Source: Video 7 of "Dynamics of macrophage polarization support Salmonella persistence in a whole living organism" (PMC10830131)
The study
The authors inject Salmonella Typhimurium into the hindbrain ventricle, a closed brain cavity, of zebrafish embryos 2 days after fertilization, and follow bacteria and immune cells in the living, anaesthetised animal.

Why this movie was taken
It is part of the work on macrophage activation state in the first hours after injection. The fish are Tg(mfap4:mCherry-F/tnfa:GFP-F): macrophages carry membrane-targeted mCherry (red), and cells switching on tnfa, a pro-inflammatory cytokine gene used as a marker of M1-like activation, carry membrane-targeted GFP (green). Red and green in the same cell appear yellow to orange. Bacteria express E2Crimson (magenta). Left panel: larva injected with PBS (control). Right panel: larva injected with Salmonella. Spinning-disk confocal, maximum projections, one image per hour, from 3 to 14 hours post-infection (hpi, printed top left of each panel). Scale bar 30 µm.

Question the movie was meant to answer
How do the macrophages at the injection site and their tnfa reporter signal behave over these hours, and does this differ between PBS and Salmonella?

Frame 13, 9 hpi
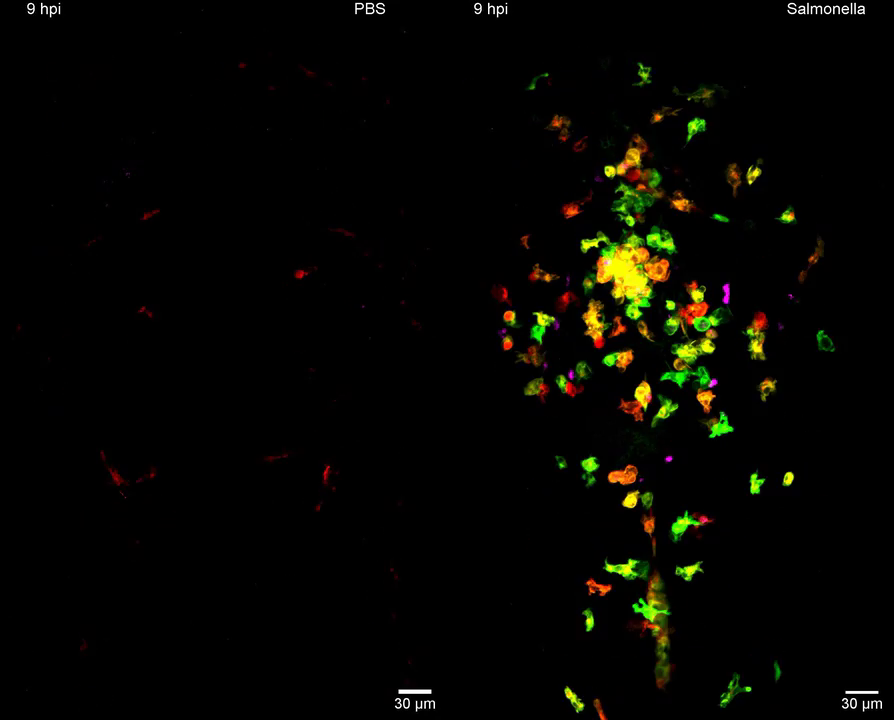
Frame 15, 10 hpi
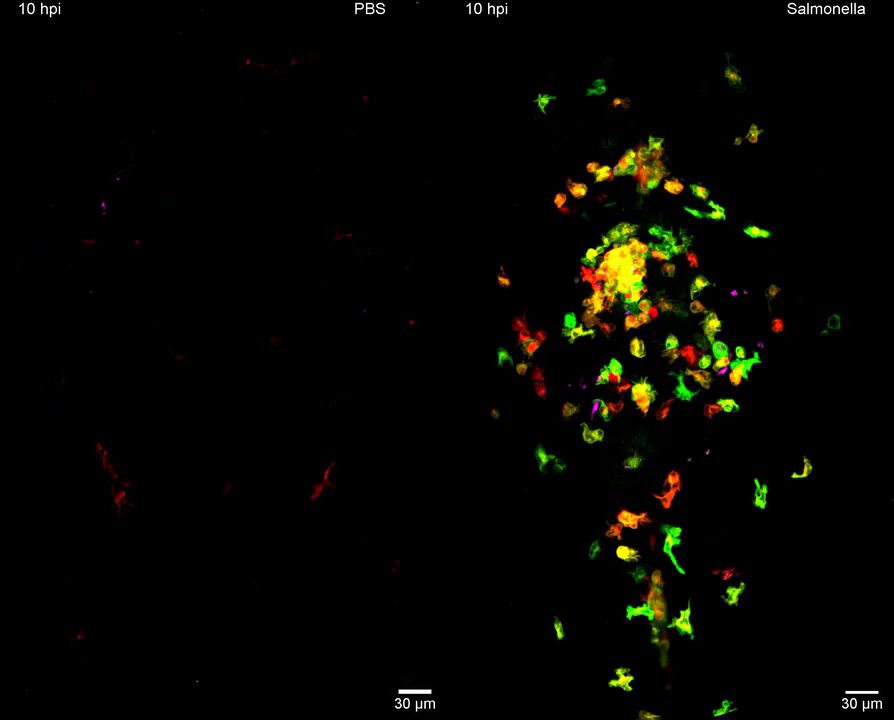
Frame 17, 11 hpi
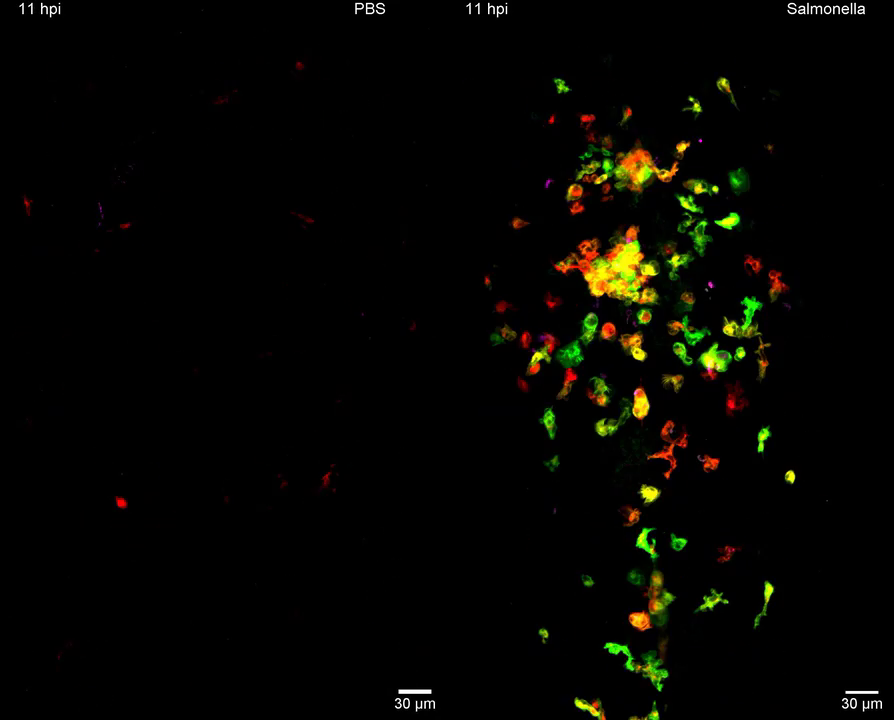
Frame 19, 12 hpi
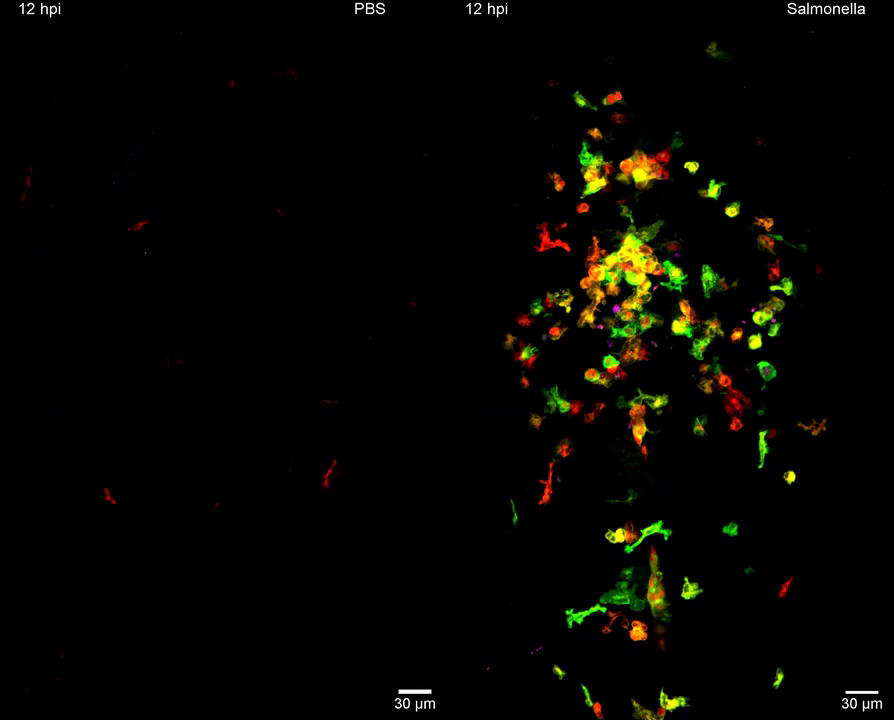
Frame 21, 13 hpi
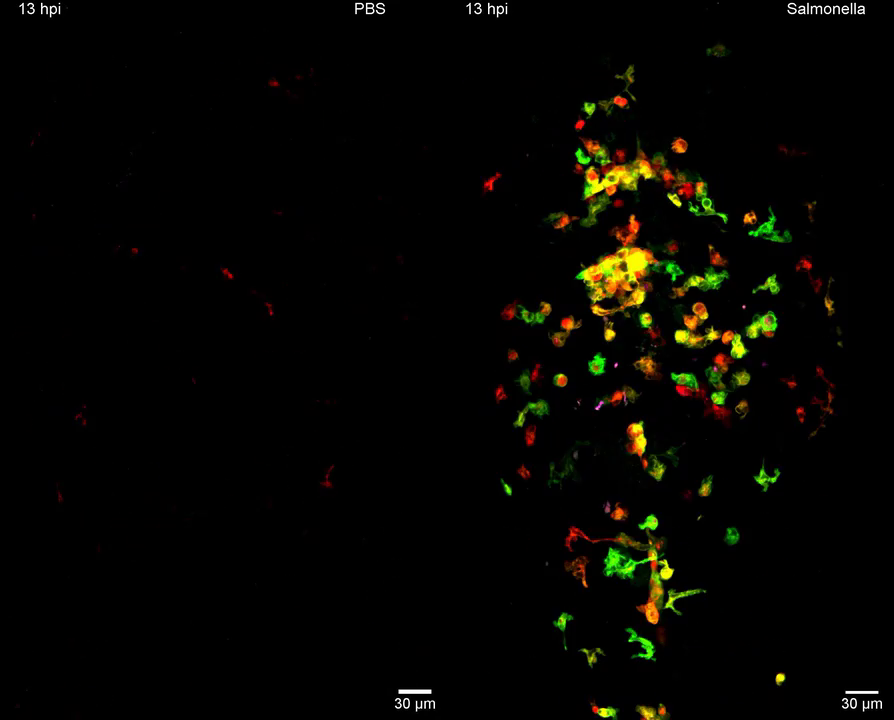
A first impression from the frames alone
Rounded mfap4-reporter cores sit inside tnfa-reporter-rich outlines. Seen: from about 9 hpi, and clearly at 13-14 hpi, some rounded cells show a ball of mfap4:mCherry-F enclosed by a rim dominated by tnfa:GFP-F. Both reporters are membrane-targeted, so one cell should carry both on the same membranes. Inference: tnfa-positive macrophages may be engulfing other macrophages, including dead or infected ones. Alternatively, mCherry may build up in lysosomes while GFP is quenched there, or two cells may overlap in the projection. The appearance comes after the activation plateau and during the bacterial decline, when clearance of spent macrophages would be plausible. If it is engulfment, bacteria could be passed between macrophages.

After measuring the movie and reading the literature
Red balls inside green-rimmed macrophages: engulfment unproven
Late in the infection movie some rounded immune cells show a red centre inside a green rim, but in 10 of 13 hand-picked examples red is still strong at the green ring, and flattened hourly images cannot show whether one macrophage has eaten another.

The tests that would settle this finding cannot be run on this file: single z-planes, frequent images of an uptake, and acid or death markers. The one test that could be run against chance overlap came out against it.

The first reader saw balls of macrophage red inside rims of tnfa-reporter green and suggested that activated macrophages eat other macrophages. The pattern can be seen. It is scarcer early (11 detections at 3-8 hpi, 41 at 9-14 hpi), and the reverse arrangement is less frequent late (21), though nearly equal at 14 hpi, 6 against 8. These are detections per image, with some false hits.

Sliding green against red by 20-35 pixels gives more hits than the true alignment at 11 of 12 hours and about the same at 14 hpi; over 9-14 hpi it is 56 against 41. The null is imperfect, but the count gives no support to engulfment. Nine of 52 hits carry E2Crimson, which the magenta display also paints red, and video 6 shows the same look in tnfa cells holding red bacteria. 

In 10 of 13 hand-picked profiles, red is still 65-100% of its maximum at the green ring. Usually, then, there is no red-free rim: red is filled in and green is hollow. One infected cell in the authors' Fig. 6C looks like this, and video 4 has compact bright mCherry-F macrophages. The simplest reading is one rounded cell whose two reporters are distributed differently, plus some overlaps. The cause of the different distribution is untested.

Some measurements go against that reading. Three of 13 profiles have low red at the ring. In 5 of 13 red stops more than about 1 um inside the outer green edge, and only 4 of 13 are near display maximum. The best cell, at 14 hpi (657,327), is a sharp red ball about 11-13 um wide in a green body. Similar cells near (645,320) at 11-13 hpi and (561,380) at 13-14 hpi argue against brief overlap, if they are the same cells. Engulfment stays possible for a few cells; no visible bacteria sit in the three most nested cores.

The paper does not report the pattern; it invokes efferocytosis only for transcripts in persistence. Recruited macrophage volume falls after 11 hpi, compatible with death or departure. Macrophages eating dying infected macrophages is already described in zebrafish mycobacterial granulomas. The original z-stacks would decide for the few good cells.

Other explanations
1. Overlap of a red-dominant and a green-dominant cell in projection (about 25% as main cause). For: the shifted null gives as many or more hits at 12 of 12 hours within noise. Against: isolated, concentric cells at similar places an hour apart, if they are the same cells.
2. Engulfment of a macrophage or corpse by a tnfa+ macrophage (about 20% that it accounts for a few cells; about 30% for the single cell at 14 hpi, 657,327). For: 3 of 13 profiles look nested; possible persistence near (645,320); late red-inside bias 41 to 21. Recruited mfap4+ volume falls after 11 hpi in Fig. 6 supplement 1B, compatible with loss or departure. Against: no uptake seen; counts not above null; inverse nearly equal at 14 hpi (8 to 6); even in the best cell the red edge meets the green ring, which overlap also allows.
3. E2Crimson bacteria drawn in magenta. Seen for 9 of 52 hits; a direct overlay is not visible in the other 43.
4. Channel misregistration: rejected. Crimson bleed into mCherry: not supported, red minus blue only 0.6-6.8 in magenta objects at three time points, though display adjustment could hide some.

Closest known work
Nearest: PMC4509513 (opened by keyword). In zebrafish M. marinum granulomas, newly recruited macrophages phagocytose apoptotic infected macrophages. Same host and same proposed process; different bacterium and time scale. What would be new here is only the setting (tnfa+ macrophages, Salmonella, 9-14 hpi), and it is not demonstrated.
PMC4521581 (opened by keyword): comparable line (mpeg1:mCherryF/tnfa:eGFP-F), wound and E. coli; the passages returned do not mention red cores or engulfment between macrophages.
PMC6571464 (opened by keyword): cultured mouse macrophages eat their own dead and inherit cargo; no infection.
PMC12830592 (opened by keyword): programmed cell death of neutrophils and macrophages in Salmonella-infected zebrafish; passages returned show no imaged macrophage-in-macrophage uptake.
PMC6746390 (abstract only): fungal conidia passed from neutrophils to macrophages. PMC3931630, PMC10085801 (abstracts only): red tags released or accumulating in lysosomes.

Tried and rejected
A loose detector accepted many crowded patches and was dropped; a stricter one did not finish. Misregistration rejected; bacterial overlay rejected as sole cause. The chance-overlap test did not favour the finding. Tracking an uptake is impossible with hourly images. Video 6 was considered as a control, but its red is bacteria.

